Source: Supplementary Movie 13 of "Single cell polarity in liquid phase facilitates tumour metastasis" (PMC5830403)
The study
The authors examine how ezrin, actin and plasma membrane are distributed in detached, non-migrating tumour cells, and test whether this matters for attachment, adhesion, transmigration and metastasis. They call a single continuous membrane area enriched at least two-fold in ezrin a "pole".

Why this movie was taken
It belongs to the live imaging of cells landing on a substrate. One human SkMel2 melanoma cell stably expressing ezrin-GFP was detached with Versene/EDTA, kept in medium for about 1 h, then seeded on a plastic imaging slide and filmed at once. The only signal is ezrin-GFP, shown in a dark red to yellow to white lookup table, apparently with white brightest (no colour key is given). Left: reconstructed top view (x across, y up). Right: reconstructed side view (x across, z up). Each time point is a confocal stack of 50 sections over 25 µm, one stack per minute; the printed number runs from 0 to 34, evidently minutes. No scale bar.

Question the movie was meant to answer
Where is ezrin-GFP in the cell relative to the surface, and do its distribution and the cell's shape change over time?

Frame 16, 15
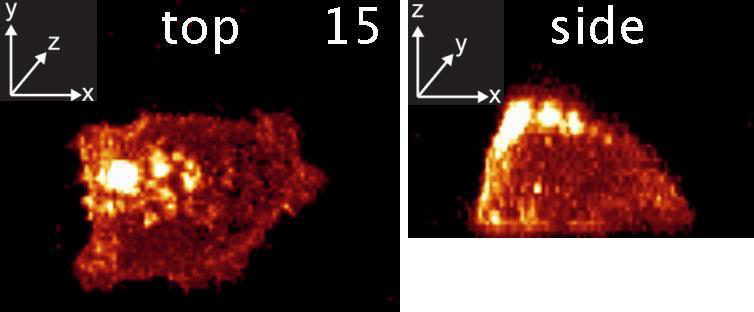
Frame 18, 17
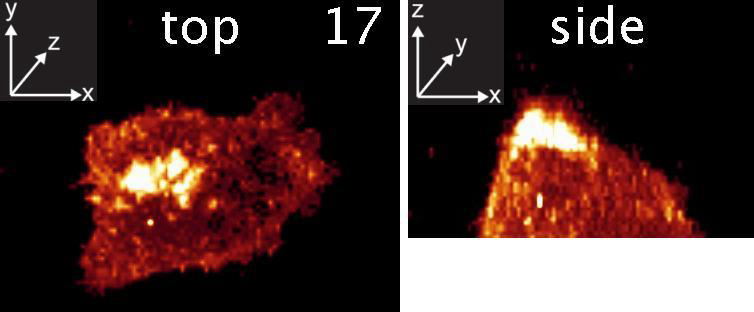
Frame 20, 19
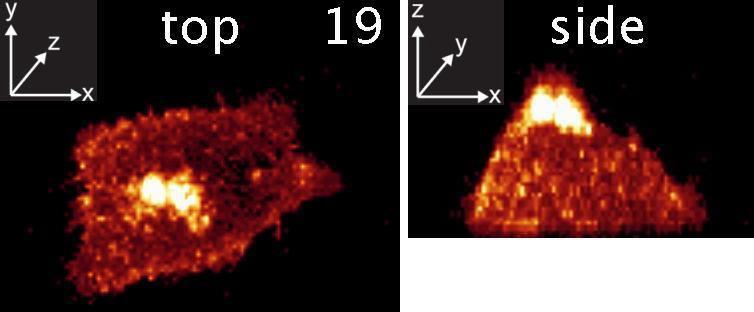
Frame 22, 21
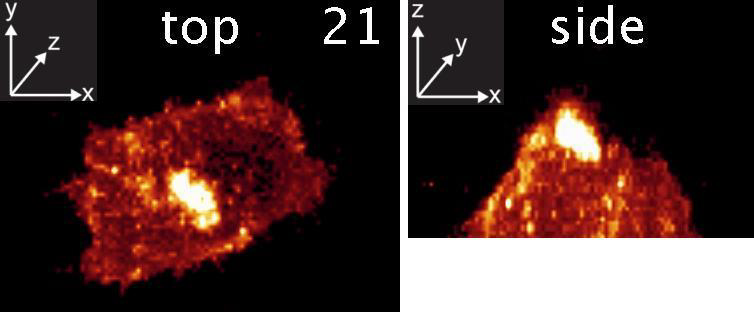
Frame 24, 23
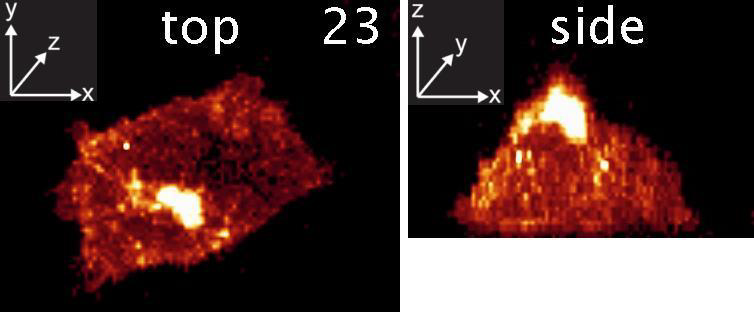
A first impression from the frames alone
The former pole flank protrudes clearly only after the pole has left it. Seen: while the pole covers this flank (clocks 0-11) its edge hardly advances, although the opposite side pushes out lobes and a corner beside the pole does reach outward. Once ezrin there thins, the edge gains fine spikes (about clocks 15-22). Later it forms angular corners, then a long pointed process and broad lobes reaching beyond the old edge (clocks 28-34). Known: ezrin ties membrane to cortical actin, and higher membrane-cortex attachment can suppress protrusion in other cells. Inference: the pole may locally block protrusion, and its departure may release the block. One flank thus serves as its own before-and-after comparison, adding to the evidence from the first spreading side. The delay of several minutes leaves room for simple late spreading or newly formed adhesions.

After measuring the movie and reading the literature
Little protrusion follows where the ezrin pole left
In one landing melanoma cell, after the ezrin-rich cap moved from one side to the top, only part of the vacated edge pushed outward while the rest drew slightly back, so the cap's departure is not shown to release a block on protrusion.

What the causal claim needs, local manipulation of ezrin and many cells, cannot be run here. What could be run came out split: in this one cell, 2 of 4 pole-covered sectors advanced after the pole left and 2 of 4 drew back.

Ezrin ties the membrane to cortical actin, so a thick pole might hold an edge still. The first reader proposed a before-and-after comparison: the flank is quiet under the pole, then protrudes once the pole has climbed to the top. I measured the outline by sector over all 35 frames.

The first half is roughly right. The opposite side advances steadily, +27 px at clocks 2-4 and +75 px at 31-34, and the pole leaves flank and base around clocks 13-17. The flank is not simply still, though: its 160-200° part moved out 9-10 px under bright ezrin and then withdrew, partly because the whole cell core shifts right.

The second half holds only in part. A process at 180-200° ends 17 px beyond the start, and 160-200° switches from retreat to advance, while uncovered sectors slow; this favours the reader. But 120-160° retreats after losing its ezrin, the left-upper quadrant ends at 7391 px against 7577 px, and the base process is intermittent, mostly 8-14 min late. Spikes rise on other edges as well. Edge ezrin and advance are weakly anti-correlated between sectors, not robustly within them.

None of four other movies shows a flank selectively held and then released. In Movie 14 a base fan appears after the pole lifts, matching the order, but the pole side is the first to protrude. Movie 15 spreads beneath a flank cap and opposite it. In Movie 16 one side protrudes after the pole turns away, yet the edge beside the pole grows as much. Movie 12 cannot test it.

The paper shows reorientation and faster spreading of polarised cells, and draws the pole as the later cell rear, but I found no plot of edge against ezrin. High ERM at non-protruding edges is known with perturbations (PMC11378911); what remains is one descriptive case.

My reading is ordinary asymmetric spreading with a mostly quiet former pole flank, 0.70. Seen: the partial, late process. Untested: any cause. The claim covers this one cell only.

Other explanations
1. Local ezrin block released by departure, about 0.13. For: 2 of 4 covered sectors switch from retreat to advance; opposite side leads; weak negative between-sector correlation; Movie 16, 0-45° fringe rises from 2-29 px (clocks 0-7) to about 500 px (clocks 12-13) as the pole turns from 54-89° to 126-141°. Against: the other 2 of 4 retreat; the edge moved out about 10 px beneath the pole at the start; delay; within-sector correlation not robust; in Movie 16 the 90-135° fringe beside the pole grew as much.
2. Geometry or adhesion, about 0.12: a steep pole wall keeps the base from forming a lamella until the cap rises, with no biochemical block. For: Movie 14, pole height 48 px (clock 9) to 108-136 px (clocks 14-15), base fan from about clocks 17-19. Against: no prompt response in the main movie; nothing in Movie 14 shows the other sides spreading earlier, so no selective hold is visible.
3. Projection, segmentation or drift artefact, about 0.05 for the late process: outline stable at thresholds 40-100 and the process survives core correction. More likely for the early advance and withdrawal, because core correction turns 160-180° before-departure retreat into slight advance.

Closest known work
Nearest opened: PMC11378911 (passages). Endothelial Rho is absent in protrusions and activates ERM proteins in retractions; inhibiting ERM kinases SLK/LOK promotes spreading and long processes. Same: high edge ERM goes with a non-protruding edge. Differs: spread cells, ezrin reporter and perturbation, no pole leaving a flank. What is left as new here: one descriptive case in a landing cell, without a demonstrated release.
PMC2994655 (opened at passages): reduced membrane-cortex attachment in zebrafish progenitors increases blebs at the expense of lamellipodia and filopodia. Same principle, different protrusion outcome, no pole.
PMC3426669 (opened at passages): apical moesin/actin domain in adhering endothelial cells; its loss gives irregular spreading. Same distal ERM cap; no flank release.
PMC3619129 (abstract only): ERM in T-cell uropods. PMC6718686 (abstract only): moesin restricts protrusions in border cells. PMC5830403: source paper, opened. Targeted searches for papers on membrane-proximal actin and actin-membrane release did not return them.

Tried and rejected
Not runnable: local ezrin recruitment, actin or adhesion readout, many-cell kymographs; these are what the causal claim needs.
Run: before/after rates per sector with and without drift correction: split, 2 of 4 for and 2 of 4 against. Velocity-ezrin correlation with lags and rotation null: weak, not robust within sectors. Thresholds 40-150: 150 discarded. First side-view base extents had the left edge stuck at the separator, redone. Movie 15 top-view segmentation unstable, so eye and side-view base extents only: left (cap side) x=276 at clock 5, 254 at 15, about 207-186 at 32-34; right 377, 394 and 433 at clock 30, later values drift-affected. Movie 16: mean cosine of fringe to pole -0.48, -0.18, -0.03, -0.26, -0.45, -0.55, -0.51 at clocks 0-6, then +0.06 to +0.36 at 7-17; cell and pole both move, so not decisive. Movie 12: faint base signal under the pole in side view, not counted.

